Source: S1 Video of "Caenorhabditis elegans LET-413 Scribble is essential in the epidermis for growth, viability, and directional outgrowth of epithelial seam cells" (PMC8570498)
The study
The authors use inducible, tissue-specific protein degradation in Caenorhabditis elegans larvae to study the polarity protein LET-413 (Scribble) in epithelia, including the epidermal seam cells. These epithelial cells lie in a row along each side of the animal, embedded in the hyp7 syncytium, and divide in each larval stage.

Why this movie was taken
It is part of the basic description of normal seam cells. The strain (SV1009) carries the markers with no LET-413 depletion. GFP::PH marks the cell membrane and GFP::H2B marks DNA, both driven by the wrt-2 promoter. Both are GFP, so the yellow-orange shades are a display choice, not two channels. The larva (L1) was paralysed with tetramisole and imaged by lattice light-sheet microscopy at 7 h post hatching, every 20 s; the stacks were deconvolved and rendered in 3D. Single panel. The printed clock runs from 00:00 to 01:06:15.622 (read as h:min:s). No scale bar; anterior and posterior are not labelled.

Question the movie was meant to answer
How do the shapes and membranes of the seam cells behave over time at this stage?

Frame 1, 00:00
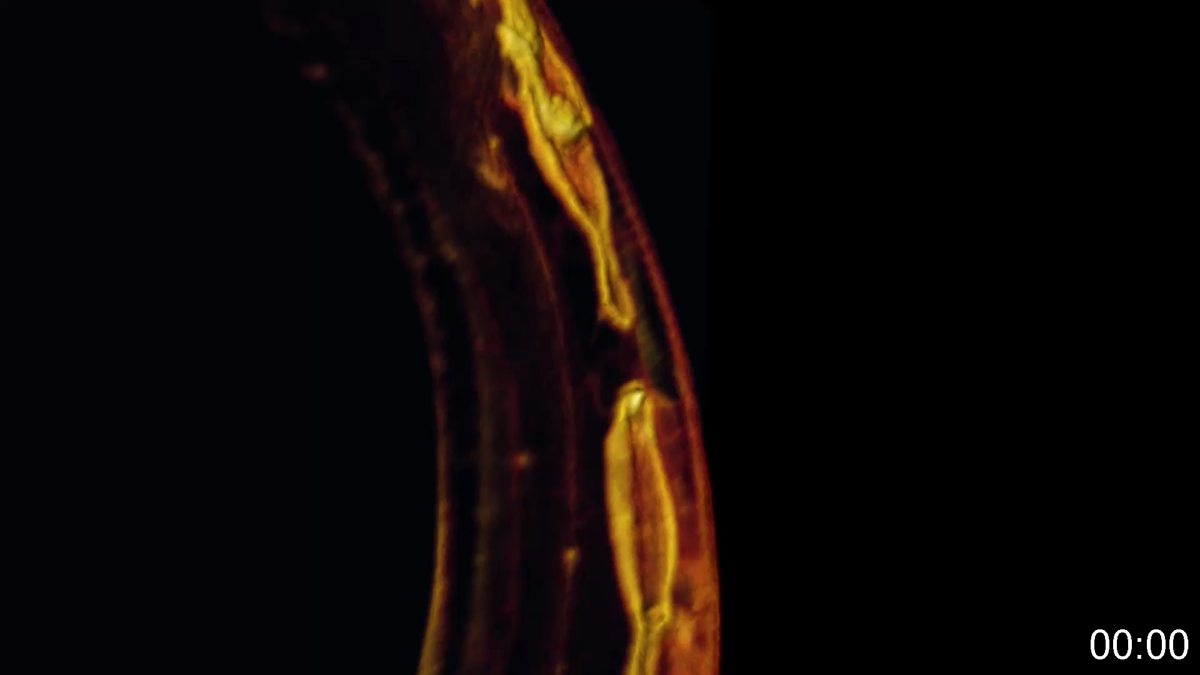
Seam cells are epidermal stem-like cells, lying in a row within the hyp7 syncytium that surrounds them and joined to their neighbours by apical junctions. In L1, known lineages show most of them dividing along the body axis: typically the anterior daughter fuses with hyp7, while the posterior daughter stays a seam cell and stretches to rejoin the next one, closing the row. Here GFP::PH, a PI(4,5)P2-binding probe, outlines the plasma membrane and GFP::H2B marks chromatin. With LET-413 intact, the movie asks how these cells normally change shape and move their membranes, setting the baseline for depletion.

The row is currently interrupted. One seam cell narrows into a long process with a slightly widened, blunt end, and stops short of a spindle-shaped neighbour whose facing end is bright and compact. That neighbour still touches the next cell at its other end, so contact is lost or not yet made only locally. The gap probably lies where a daughter has left the row by fusion, and the tapered process may be reaching across it, but one frame cannot show fusion or direction of movement. The bright, lobed mass in the upper part of the row could be chromatin or folded membrane at a cell boundary; the shared GFP leaves this open.

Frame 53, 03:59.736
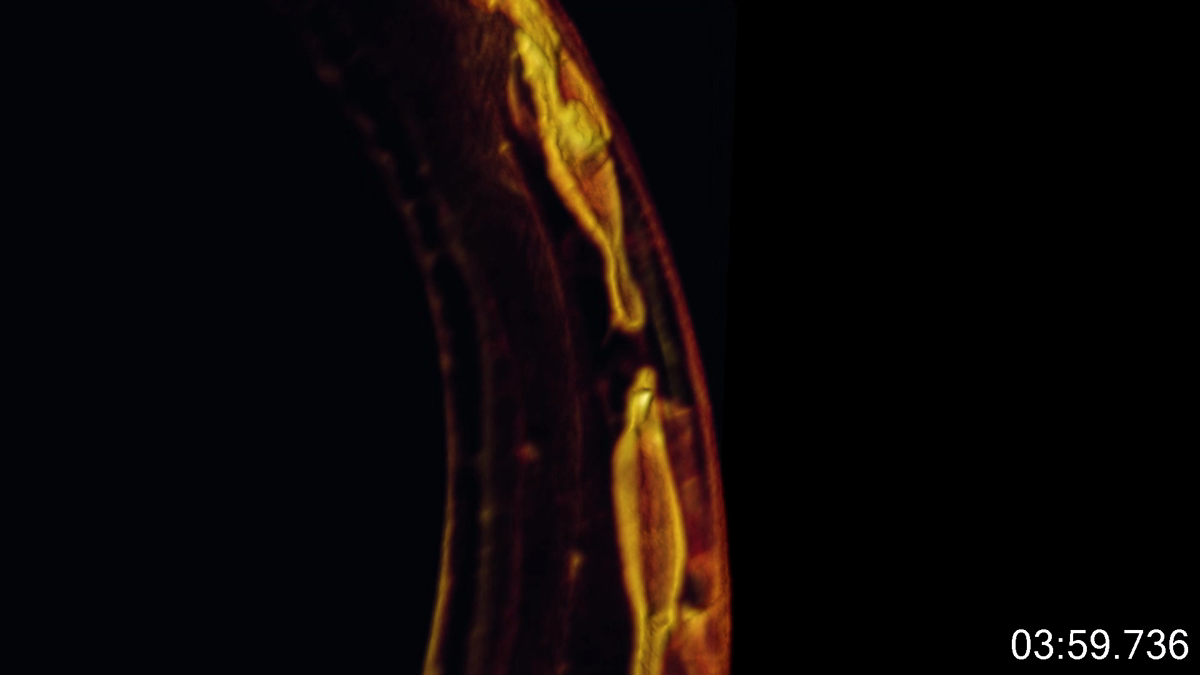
The seam cells are starting to close the gap, and the advance comes mainly from the spindle-shaped neighbour. Its blunt facing end has drawn out into a narrow, finger-like tip that extends past the bright spot, while the contact at its far end has not followed. This is therefore local extension rather than the cell sliding or the body drifting. The gap has shrunk by about a fifth, nearly all of it in a burst during the first 80 seconds; after that the distance barely changes.

The opposing process, which I suggested might be reaching across, has not clearly lengthened relative to its own cell body. Its end has become rounder, and a faint, thin spike at its edge resembles a filopodium. Active actin polymerisation probably pushes both ends and lets them probe for a partner, but actin is not labelled here. The bright spot staying behind the advancing tip suggests folded membrane or a remnant of an earlier contact rather than the leading edge. The lobed mass has kept its form, so its identity remains open.

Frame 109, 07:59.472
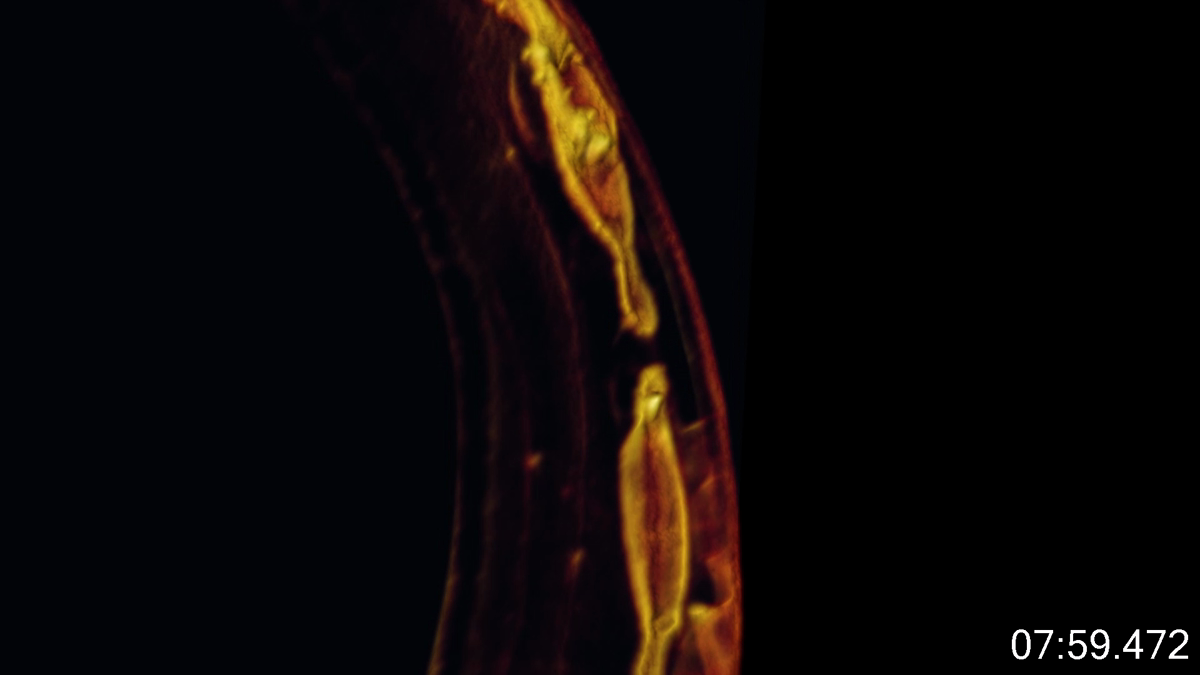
The two seam cells keep approaching, but more slowly, and the advancing tip now broadens as well as extends. The spindle-shaped cell's narrow finger has swollen into a rounded knob that reaches slightly farther past the bright spot, while the contact at its far end stays in place relative to the body. The gap shrinks by perhaps a fifth, with the clearest part of the loss late in the interval. A broader tip would give the cell more membrane for probing and for an eventual new junction; branched actin could drive it, which is a guess here.

The opposing process still shows no clear lengthening beyond the slight drift of the whole animal. Its end has become lopsided and keeps a thin spike beside the gap, so its membrane is active without much net advance. The ends have not touched.

Farther up the row, the lobed mass has broken into smaller, uneven lobes. This favours folded membrane being rearranged over a single rounded nucleus, though chromatin is not excluded.

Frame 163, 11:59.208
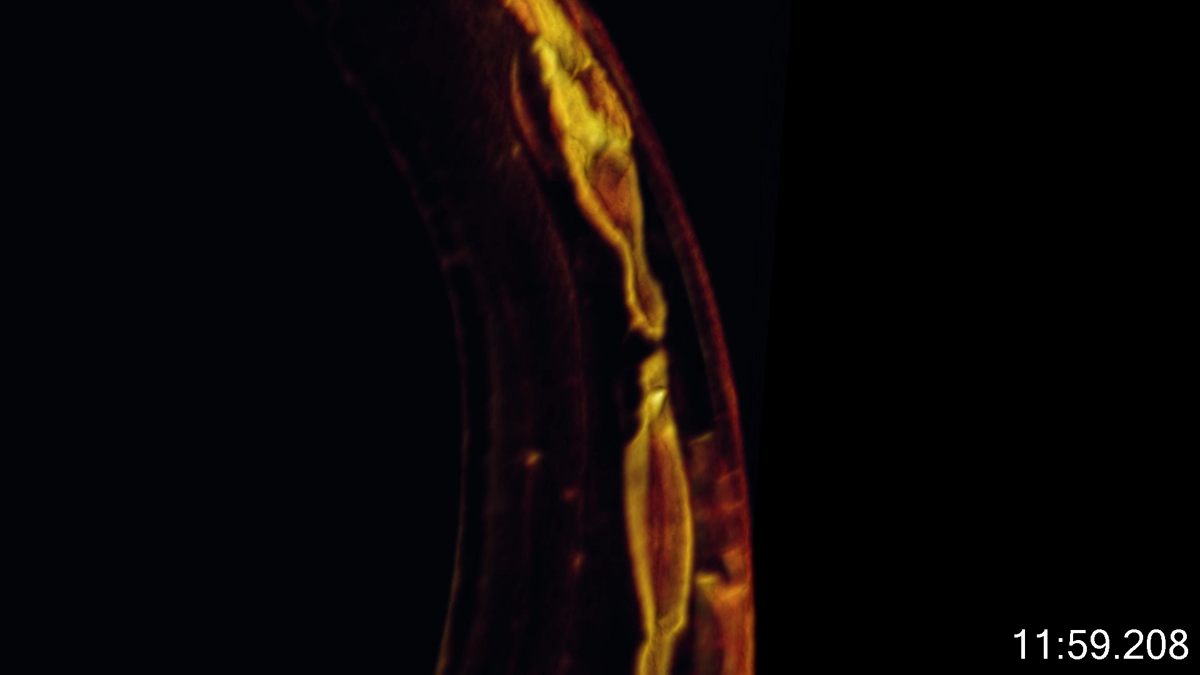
The two seam cells are now almost in contact: about half of the remaining gap has closed. The spindle-shaped cell again does most of the work, its tip moving farther beyond the bright spot, which stays with the cell body. The advance is uneven, with an early step, slow progress, then another clear gain in the last minute. This fits bursts of protrusion, probably from actin assembly, better than steady pulling on the whole cell.

The broad knob I described did not persist; the tip has narrowed to an angled edge. The opposing process now advances slightly too, and its end sharpens at the corner facing that edge, so the cells may be sensing each other at close range. A thin dark cleft still separates them, so no contact or new junction can be claimed.

Farther up the row, the lobes have spread into a ruffled sheet with an arched margin over the cell body, further supporting membrane remodelling at a cell boundary.

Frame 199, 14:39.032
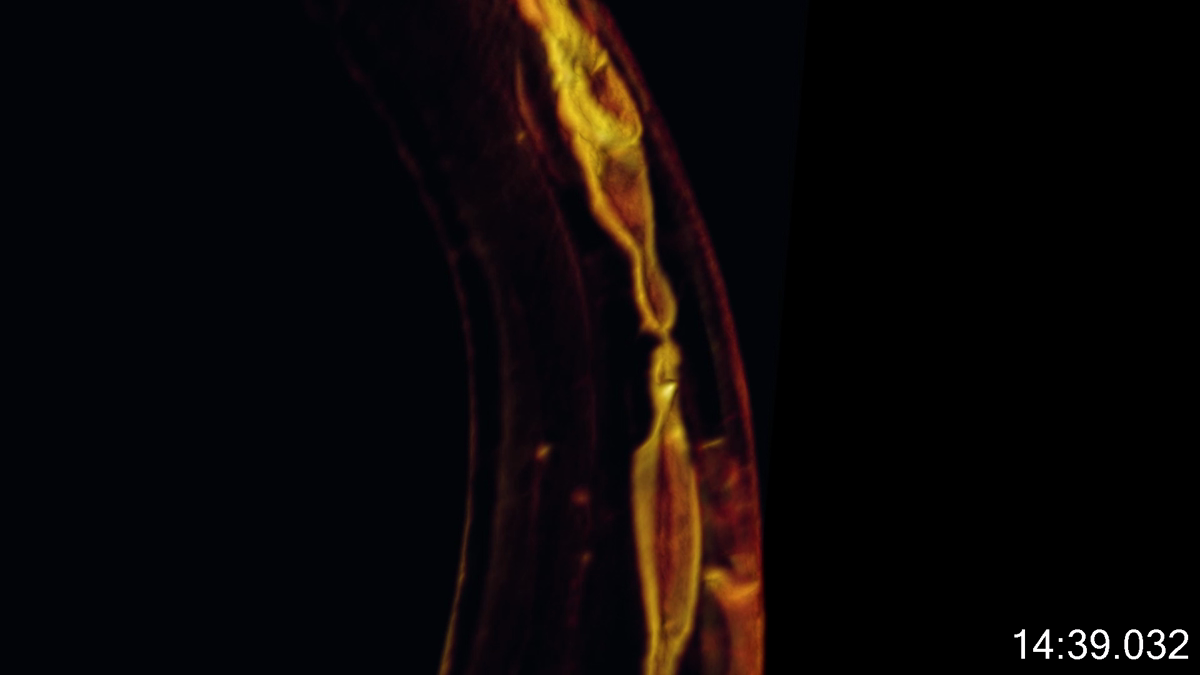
The two seam cells appear to make first contact, at a single point. For about the first minute the cleft hardly changes; then, between about 13 and 14 minutes, it closes quickly as the spindle-shaped cell's tip edges forward beyond its bright spot and the opposing process draws one corner into a short point. From about 14 minutes a thin strand of GFP::PH-labelled membrane bridges them, and it is still there now. It is far narrower than either process, so the cells probably meet through a small protrusion before the contact widens. Overlap in the 3D rendering could mimic touching, and without a junction marker I cannot say whether cadherin adhesion or an apical junction has begun.

The spindle-shaped cell's angled edge has rounded into a small knob behind the contact, while the other process keeps its side spike, so both ends remain active.

Farther up the row, the ruffled membrane's margin has become a smoother, rounded arch, consistent with continued remodelling at that boundary.

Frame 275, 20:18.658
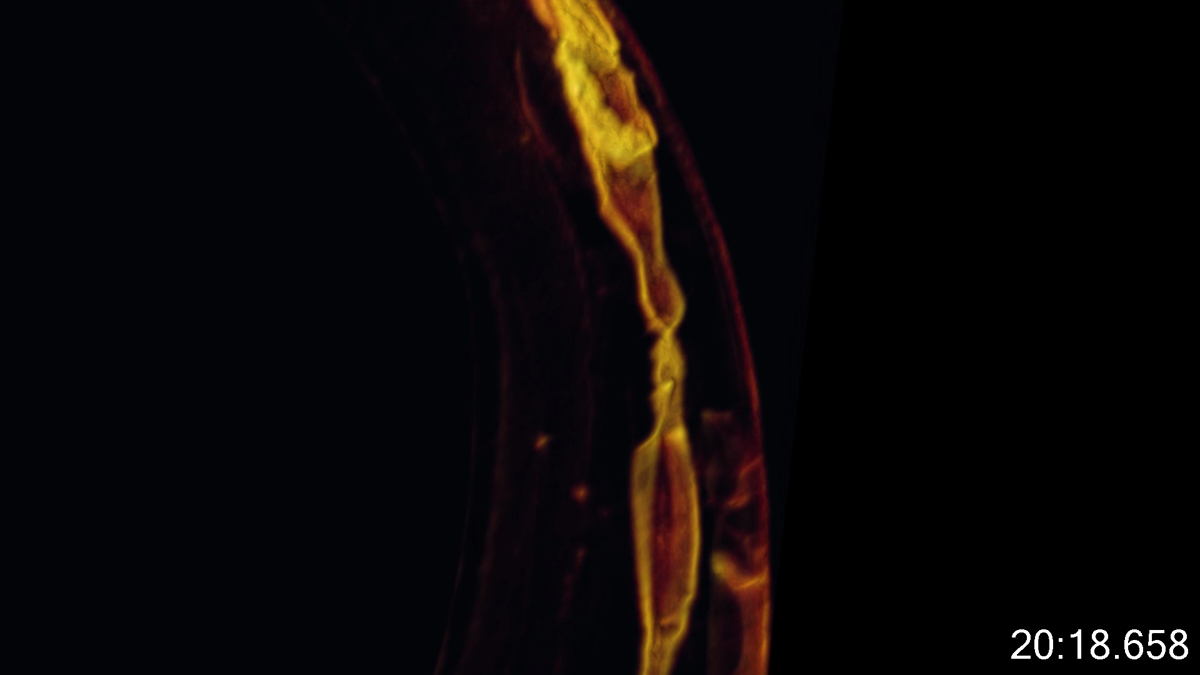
The two seam cells hold their first contact and then begin to reinforce it, moving from reaching to consolidation. The membrane bridge persists for almost six minutes, but not steadily: it thins around 19 minutes, then roughly doubles in width in the last minute. This persistence makes a chance overlap in the rendering less likely, though the join is still narrower than either process, and a mature junction cannot be inferred.

Neither cell advances much further. Instead, both fill out behind the contact: the spindle-shaped cell's process broadens, and the tapered cell's neck widens by about a quarter after staying almost constant before contact. The bright spot loses its compact glare and blends into the broader process, more than general dimming would explain. That favours folded membrane being flattened or drawn into the extension. Adhesion probably now holds the tips while cortex and cytoplasm follow, but neither is labelled.

Farther up the row, a second advance begins. From about 15 minutes a bright, finger-like ridge enters along one flank of the tapered cell's far end and moves toward it, covering about the width of the original gap by 20 minutes. Meanwhile the smooth arch turns ragged and its edge starts to spread over the tapered cell, so a neighbour there may be extending too.

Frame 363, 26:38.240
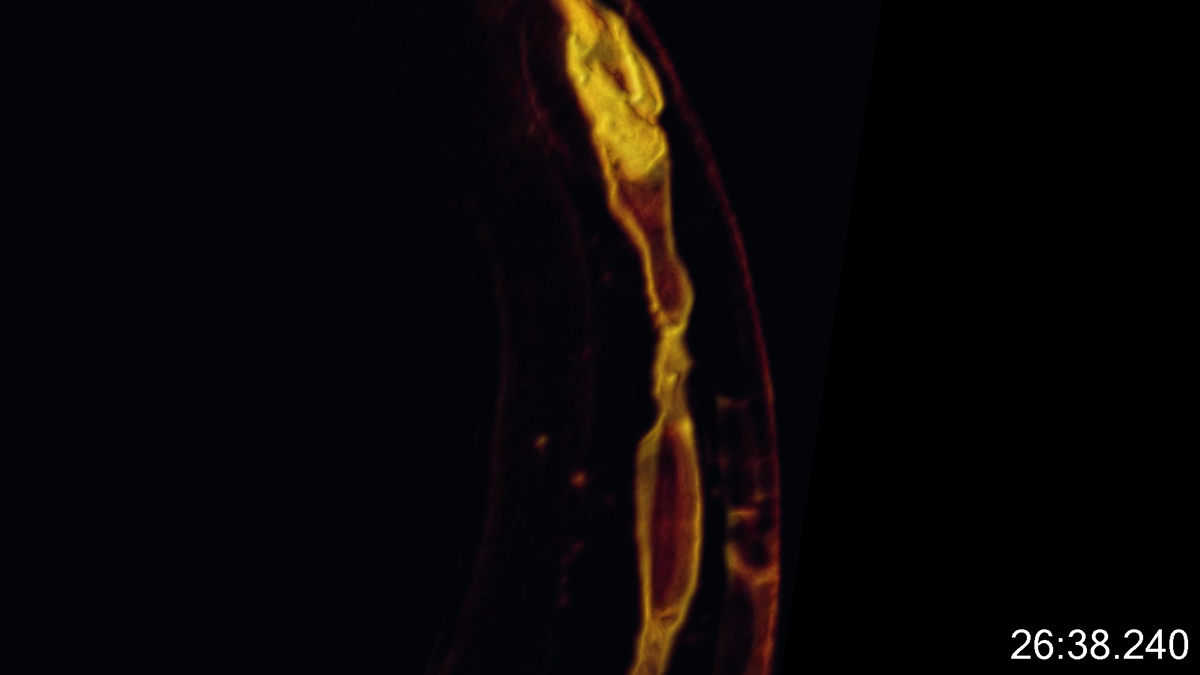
The two seam cells widen their join, turning a point contact into a short, shared front. The pinch grows by about half, nearly all by 23 minutes, and then holds its width while a brighter GFP::PH line comes to cross it. Two apposed membranes would give such a line, which also argues against fusion of the two cells, although a membrane fold seen edge-on could look similar. The cells are probably spreading adhesion sideways from the first contact, as in other epithelia where cadherin and actin extend new junctions; neither is labelled here.

Neither process lengthens clearly. The tapered cell's side spike gives way to a small, beaded edge beside the join, and the spindle-shaped cell puts out a small bump, so the free membrane stays active. The tapered cell's neck also widens slightly further.

Farther up the row, the larger movement of this interval finishes. The finger-like ridge advances along the flank until about 23 minutes, having covered roughly twice the original gap since it appeared, then stops beside the tapered cell's far end. The membrane below it loses its ragged opening and becomes a smooth cap, whose margin creeps toward the new contact until about 22 minutes and then holds. This looks like a reaching process spreading as a thin sheet, but whose membrane forms the cap remains unclear, and some turning of the animal may exaggerate the shift.

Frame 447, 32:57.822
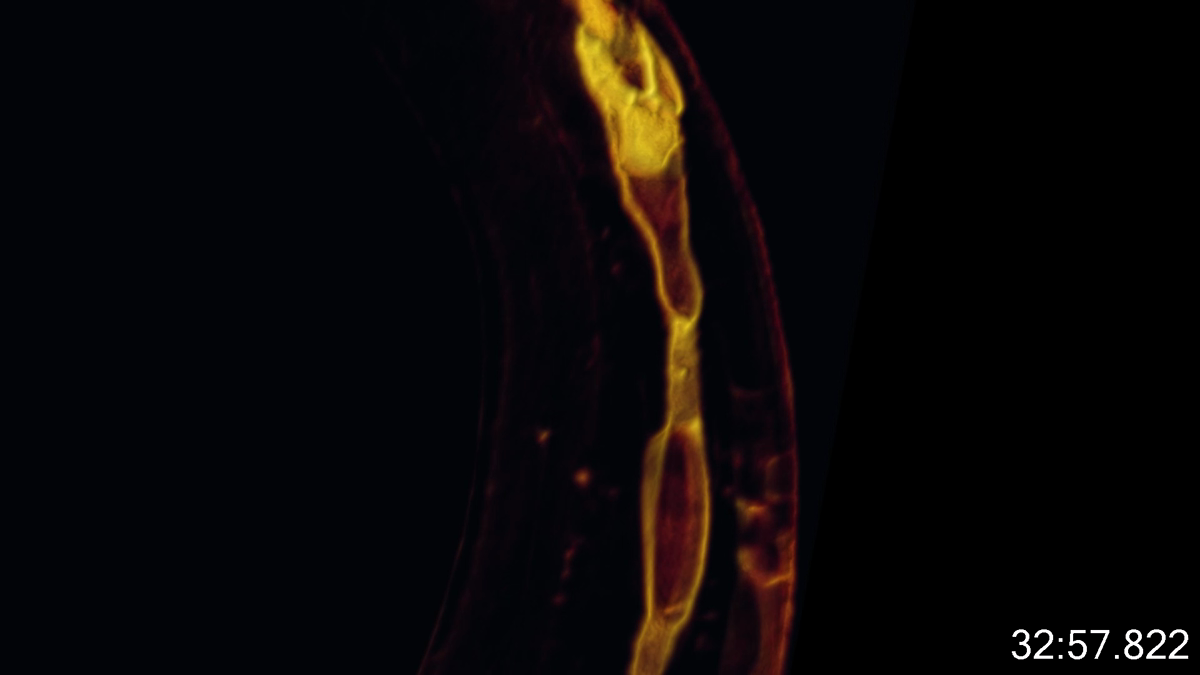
The joined seam cells now smooth and stiffen their shape, turning two restless tips into one continuous strand. The free membrane quietens in order: the spindle-shaped cell's small side bump sinks into its outline within about two minutes, while the tapered cell's beaded edge shrinks more slowly and is gone only near the end. The spindle-shaped cell's process becomes an almost parallel-sided column, with only a small fold left inside. Probing probably stops once the partner is found, and cortical tension across the new adhesion would straighten the edges; actin, myosin and cadherin are unlabelled.

The join is only slightly wider and has barely moved, so this phase is reshaping rather than advance. A bright GFP::PH line still crosses it, further supporting two separate apposed membranes rather than fusion.

Farther up the row, the cap keeps its position over the tapered cell, so the creep I noted earlier has not continued. Its surface still refolds, gaining an oblique ridge near its margin.

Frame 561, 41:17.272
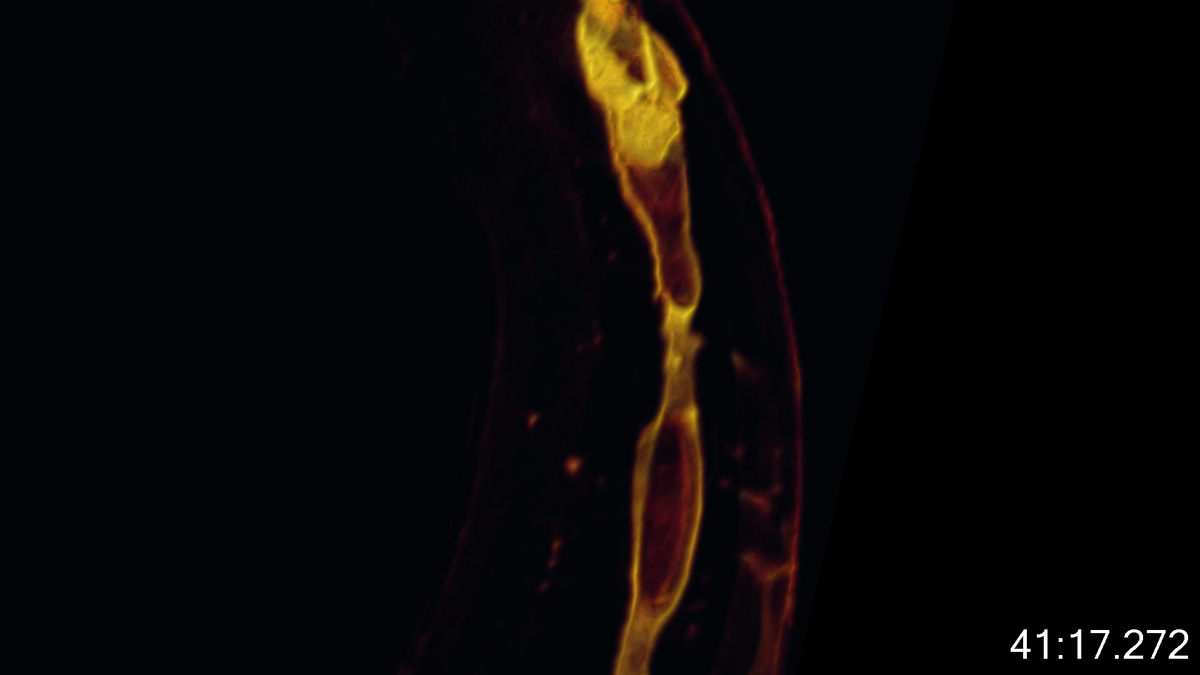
The two seam cells keep their join, but their free membrane becomes active again, so contact has not permanently silenced protrusion as I suggested. The spindle-shaped cell begins first: within about three minutes its straight process bulges on one side, and from about 39 minutes the bulge sharpens into a small, hooked projection. The tapered cell follows late, regrowing a short spike on the opposite side, beside the join. Both projections point sideways toward the surrounding hyp7, so they probably reflect local actin-driven ruffling that might widen the strand, rather than a search along the row; actin is unlabelled.

The bright GFP::PH line still marks the join, and the distance from it to the spindle-shaped cell's body hardly changes. The adhesion therefore appears to hold while nearby membrane is remodelled, with no net lengthening. The process has become uneven, with a slight waist below the projection.

Farther up the row, the cap has not advanced relative to the tapered cell, although its surface ridges still shift.

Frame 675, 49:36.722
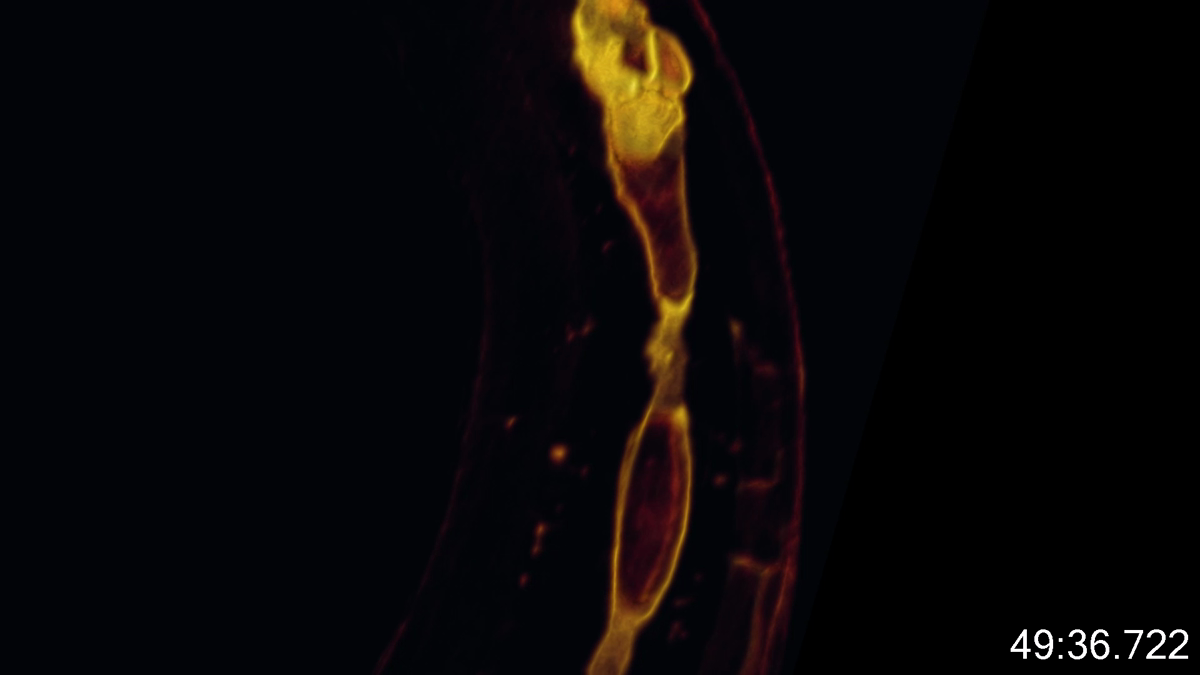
The two seam cells keep their adhesion while the membrane beside it remodels, so the ruffles come and go around a contact that lasts. The spindle-shaped cell draws in its hooked projection and the tapered cell loses its side spike, both within about three minutes. After a quieter phase, the spindle-shaped cell starts bulging on the opposite flank near 47 minutes, and by now this is a folded, lobed ruffle with a bright GFP::PH crease, where membrane is probably stacked. Local actin assembly could switch sides like this; a slight roll of the animal might exaggerate the switch.

The join stays the same distance from the spindle-shaped cell's body, so the ruffling again brings no net lengthening. Its bright line now curves into a shallow cup around the tapered cell's end, hinting that the contact is spreading over that tip. Two distinct cell ends still argue against fusion. Behind its end, the tapered cell's neck has widened by another sixth and is now more than twice its starting width, so this once narrow process is becoming part of a broad cell body.

Farther up the row, the cap's ridges shift only slightly and its margin has not advanced.

